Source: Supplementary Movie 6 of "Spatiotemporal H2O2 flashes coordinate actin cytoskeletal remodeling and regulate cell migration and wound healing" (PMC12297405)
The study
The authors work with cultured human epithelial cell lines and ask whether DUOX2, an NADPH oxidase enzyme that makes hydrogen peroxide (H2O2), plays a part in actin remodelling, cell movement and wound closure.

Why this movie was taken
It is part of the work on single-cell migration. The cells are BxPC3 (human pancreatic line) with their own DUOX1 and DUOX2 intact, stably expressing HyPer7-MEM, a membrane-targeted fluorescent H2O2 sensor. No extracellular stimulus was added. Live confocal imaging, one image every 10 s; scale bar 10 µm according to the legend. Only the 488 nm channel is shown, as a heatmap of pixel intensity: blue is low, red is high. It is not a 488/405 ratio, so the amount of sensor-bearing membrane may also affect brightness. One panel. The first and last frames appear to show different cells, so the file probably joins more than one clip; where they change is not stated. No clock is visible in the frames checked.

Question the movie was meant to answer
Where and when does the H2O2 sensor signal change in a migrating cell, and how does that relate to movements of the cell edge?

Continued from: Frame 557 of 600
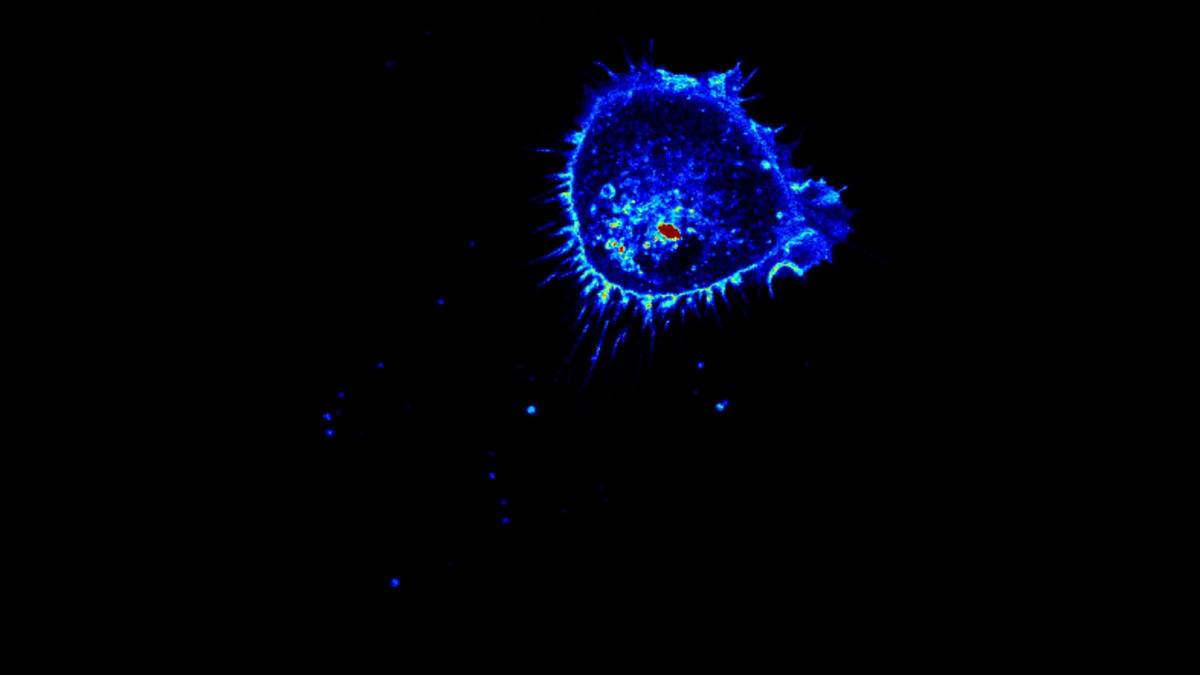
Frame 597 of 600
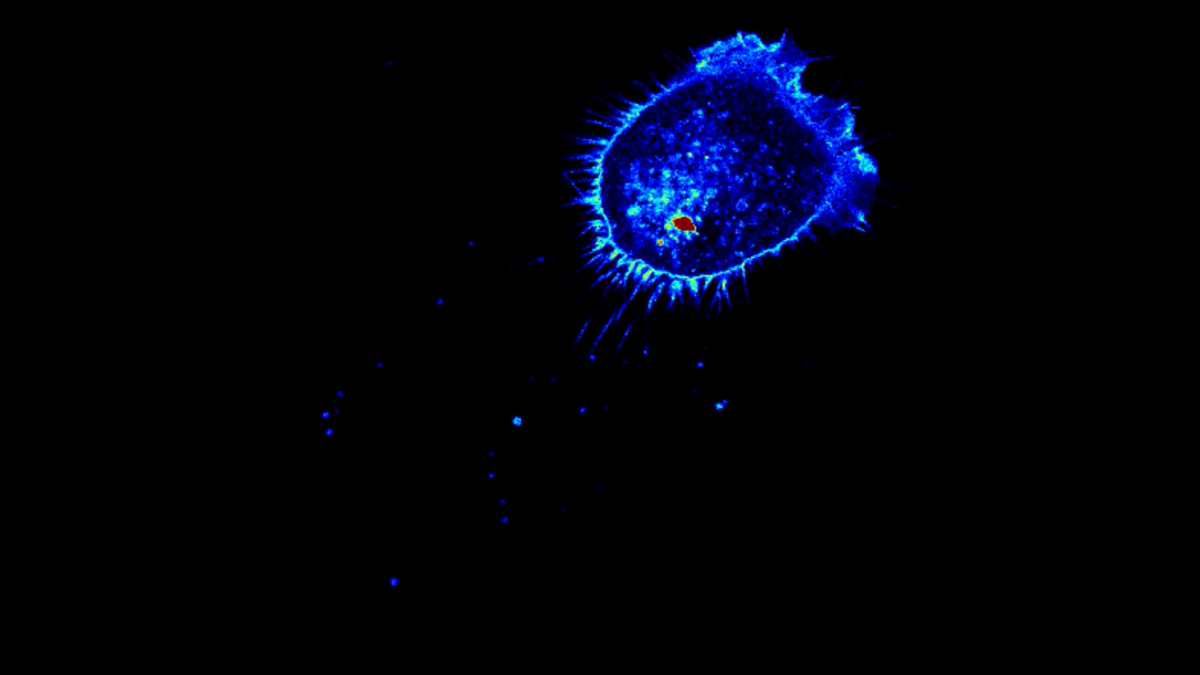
The second cell abandons its turn and rebuilds a front between the failed flank lobe and the old leading edge. The flank lobe compacts into bright folds and withdraws, while the old front's remaining skirt also shrinks, leaving a shoulder lined with fibres. Ruffles then appear on the margin between them, and two lobes spread on either side into a lamella around this forward corner. Rac-driven actin assembly has probably shifted sideways again. The body stretches toward this corner: its front boundary advances nearly twice as far as its rear draws in, so front traction now outpaces rear retraction.

Between the lobes, a dim sheet precedes bright folds; later, the flank lobe extends a dim sheet beyond its folds. Neither order separates local H2O2 from stacked membrane.

Rear fibres leave small bodies near their former tips, supporting membrane shedding. The intense internal body stays saturated throughout, making a brief H2O2 pulse or focus flicker unlikely; dense endosomal membrane or sustained oxidation could explain it.

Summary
Each BxPC3 cell crawls by pushing out an actin-rich lamella while contraction, probably by myosin, draws in its rear. The rear leaves retraction fibres. DUOX2-derived H2O2 could tune this cycle, but the movie shows only the sensor, not the enzyme or actin.

The first cell (frames 1–182) moved away from its fibre fringe. It swapped among competing lobes, then pulled in a peaked, anchored rear by frame 141. By frames 177–181 it was also protruding from that rear. A different cell fills the rest. It lost its tip lobe, turned repeatedly and settled on one narrow lamella by frame 295, then built a new front on its flank by 343. Its front divided, merged and divided again by 407, and nearly vanished before 433 while the rear kept contracting. It then rebuilt a front, moved about half a body length by 557 and stretched toward a new corner by 597.

The first cell is shown in only 61 distinct images, about 10 min at 10 s each unless images were left out. For the second, held and skipped images balance, so about 70 min is sound.

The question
The movie answers this partly. It shows where signal changes, but not whether H2O2 changed. Signal rises repeatedly in ruffled or folded margins and compacting lobes (frames 141, 407), and is high at rear fibre bases (frames 1, 141, 295). A rise does not reliably mark advance. Brightening sometimes precedes extension (73–93, 343, 391), but dim sheets often spread first and brighten later (93–113, 219, 453), and retracting edges brighten too. The link is therefore stronger with ruffling and membrane crowding than with protrusion itself. The second cell's rim and an untouched outside body both dim gradually, probably by bleaching, so late dimness is not evidence of less H2O2.

A companion movie favours some real oxidation: in H661 cells with the same sensor, bright 488 nm edge patches were also about twice the surrounding heatmap level in the ratio panel, in every image sampled. Its legend says 488/405 but its panel is labelled 405/488, and it is another cell line. A ratio in these cells, an oxidation-insensitive membrane control and DUOX2 loss would be needed to separate H2O2 from membrane amount.

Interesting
Ruffling often travels sideways around the cell's perimeter before a new front forms (frames 113–141, 219–295, 343–373). This could be a propagating Rac and actin wave that steers turning; lateral waves around the edge are known in other spreading cells [PMC3914813]. I am fairly sure of the travel, but unsure of the mechanism. Imaging a Rac biosensor with labelled actin, with and without Arp2/3 inhibition, would test it.

Small bodies remain where retraction fibres stood, forming a trail behind the second cell (frame 597). One fibre tip rounded up and brightened as its fibre broke (346–349). These could be migrasomes or simple fibre fragments. I am fairly confident that some are shed membrane, but not of their type. Tetraspanin-4 labelling and electron microscopy would distinguish these.

The second cell also handled bodies already lying in its path. Two brightened when its lamella reached them and vanished as the edge withdrew, one after being carried toward the body (389–424). Uptake is possible, as other cells can engulf migrasomes [PMC10120322]. I am confident of the contact and loss, but not of uptake. Three-dimensional imaging with a label on the bodies alone would test it.

A compact internal body appeared saturated at about frame 499 and stayed so through 597, while an older cluster faded. It could be clustered endosomes, a degradative compartment holding sensor, or sustained oxidation. I am confident that it is persistent, but not of its identity. Endosome and lysosome markers with ratiometric imaging would test this.

